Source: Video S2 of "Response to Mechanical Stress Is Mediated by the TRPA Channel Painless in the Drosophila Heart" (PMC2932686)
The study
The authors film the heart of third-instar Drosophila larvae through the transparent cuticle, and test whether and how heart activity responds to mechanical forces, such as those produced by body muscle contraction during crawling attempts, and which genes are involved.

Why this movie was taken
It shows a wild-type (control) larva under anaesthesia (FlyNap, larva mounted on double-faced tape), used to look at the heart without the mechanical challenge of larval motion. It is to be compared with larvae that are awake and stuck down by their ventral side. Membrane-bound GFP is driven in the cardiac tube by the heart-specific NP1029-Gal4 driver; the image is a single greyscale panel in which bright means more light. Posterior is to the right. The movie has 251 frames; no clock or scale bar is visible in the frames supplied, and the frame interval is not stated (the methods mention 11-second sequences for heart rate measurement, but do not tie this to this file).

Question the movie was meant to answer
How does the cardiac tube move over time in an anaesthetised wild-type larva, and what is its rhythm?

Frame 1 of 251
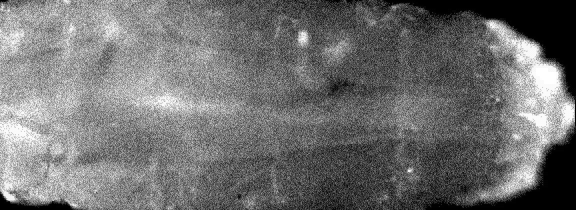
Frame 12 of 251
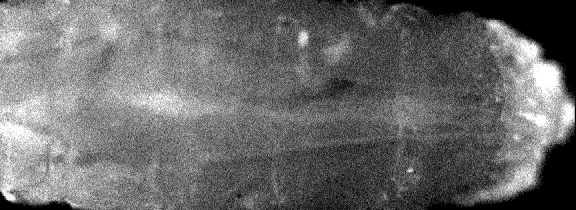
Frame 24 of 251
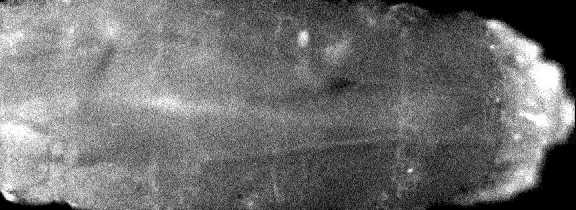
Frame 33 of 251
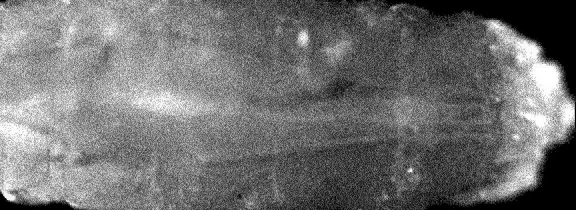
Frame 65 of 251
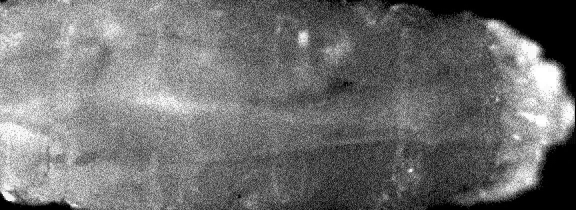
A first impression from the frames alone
The near-opposite phase of the anterior patch may be a delayed headward contraction wave, not filling by posterior ejection. Seen: the posterior walls are closest near 95-96, 103 and 243, and the anterior patch is most compact about three frames later, at 98-99, 106 and 245-246. It starts widening about half a frame before the tail end of the chamber narrows. Within the chamber the tail end already leads the front by about 0.7 frame. Inference: if compact means contracted, the patch could be the later part of the same headward wave, arriving almost half a beat late. Its early widening would then be relaxation from the previous beat, and the order that argues against passive filling would follow naturally. The delay is long compared with 0.7 frame across the chamber, so conduction would have to slow, pause at the valve region or cover a longer path. Other readings are a separate anterior oscillation locked to the same beat, or a rise into focus.

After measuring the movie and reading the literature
Fly larva aorta narrows half-beat after heart
In one anaesthetised fly larva (35 beats) part of the front vessel is narrowest about 0.45 of a beat after the tail end of the heart closes; whether that is an active late squeeze or the fall after passive filling is not settled, because the one test available, a restart after a pause in another larva, favours a squeeze at only 1 of 2 restarts and only in the more forward half of the visible vessel.

First, what could not be done: no calcium signal, depth section or fast recording exists in these files, and the one test of headward order inside the aorta came out against a wave.

The larval fly heart is a chamber near the tail that empties headward into a thinner muscular aorta. The first reader saw a midline patch in front of the chamber beating almost opposite to it, and proposed a late part of the same headward contraction.

The timing is real in this larva. Over 35 beats of 6.95 frames, the front of the chamber closes 0.77 frame after the tail, and the patch is most compact 3.15 frames after the tail (95% 3.06-3.25) and 2.41 after the front. The patch starts widening 0.89 frame before the tail narrows. Edges move around a steady centre over part of the patch; further forward it only brightens.

Phase rises through the chamber to the neck (0.06 to 1.24 radians), then reads 2.0-2.5 in the patch. Between lies a stretch with little signal. A slowdown and a step cannot be told apart.

Video S1, where the heart stops and restarts, shows the same near-opposite phase and can say which beat the narrowing follows. At restart 1 the aorta fell from about 37 to 22 pixels within three frames of chamber closure and was back at 37 with the second beat; a second measure agrees. That favours a delayed squeeze, since filling alone should push the vessel above rest. But this is 1 of 2 restarts in one animal. Only 4 of 8 positions, all in the forward half, went clearly below rest; x50-100, nearest the patch's counterpart, stayed above it. The minimum came one frame earlier at the front, not later. At restart 2 the edge measure shows narrowing after the beat at 284, but the second measure does not confirm it, and the vessel had already narrowed at 275-276, before the first weak chamber beat peaked. The body wall is relaxing meanwhile, and part of the chamber reopens as the aorta narrows, so recoil and suction remain open.

So a delayed active squeeze is the leading account, at under even odds; passive filling, recoil and suction together are about as likely.

The source paper plots this movie at one position (Fig 1C) and reports only its rhythm. Tail-first peristalsis is published for larvae (PMC3003684), and prepupal aortas are known to be closed just before systole and to open after it starts (PMC6737974). What remains new is a measured lag in one larva and one suggestive restart.

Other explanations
Passive filling by ejection alone, about 25%. For: prepupal aortas open just after systole starts (PMC6737974); S1 widens in the same frame as chamber beats (284; x50-70 at 32-38 stays above rest); a leaky elastic tube would follow flow rate, so the phase alone does not exclude it (inference). Against: in S2 widening leads the tail's narrowing; in S1 x3-55 goes below rest.

Passive recoil or suction, about 17%. The body wall is contracted in the arrest and may hold the aorta overfull; the first beat, or the reopening chamber, could empty it. For: arrest and body shortening coincide; width drifts down after restart; the drop at 275-276 comes before the chamber beat peak; the tail side of the chamber reopens as narrowing begins. Against: width returns to the arrested level at frame 38 of restart 1.

Focus change or carried tissue, about 8%. For: no depth sections, whole-band brightening at x116-148. Against: flanks change with a steady centre at x164-180, and both walls are seen moving in S1.

Separate aortic pacemaker locked to the beat, or a local response to stretch, about 5%. For: anterior-first or simultaneous order on the S1 first beat. Against: no rhythmic aortic pulsing seen during either arrest.

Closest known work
Nearest: PMC6737974 (passages read): OCT of prepupal heart and aorta. The aorta is closed just before systole, its proximal part opens shortly after systole starts and the distal part later; it is striated muscle. Same: aorta narrow before the next systole, then opening. Differs: prepupa, read as opening and filling by flow; in the passages read, no time for narrowing after a heart beat and no beat after an arrest. What is left as new: a measured lag in the third-instar larva (35 beats, one larva), widening that leads the tail's narrowing, and one restart with narrowing below rest.
PMC3003684 (passages read): in third-instar larvae (n=60) the dominant heartbeat is a peristaltic wave of caudal origin. Same: tail-first chamber. Differs: no aortic narrowing lag in the passages read.
PMC11925464 (passages read): valve opens in systole, hemolymph enters the aorta in packages; flow, not wall timing.
PMC13156796 (passage read): valve between chamber and aorta. PMC4489007 (listing only): active aortic contraction in rat.

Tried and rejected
A smooth phase ramp as proof of a wave: amplitude nearly vanishes at x212-236 in S2. S3 aortic brightness lag: out of focus; the front vessel looks dim and narrow early in the S3 arrest (frames 66-76), which is opposite to the wide resting aorta in S1 and would suit filling, but brightness, focus and body shift are mixed there. Last beats before the S1 arrest: body shift hides the order. Beat-to-beat variation in S2: period varies too little to tell which beat a narrowing belongs to. First timing script failed on syntax, rerun in a check. Neck brightness in S1's first beat: changes of a few grey levels, not used. Far-anterior signal x30-70 in S2 peaks 0.74 frame after the patch is widest: brightness on one edge of unknown nature, not used. My earlier statements that narrowing began before the chamber re-expanded, and that restart 2 gave the same result, are withdrawn.

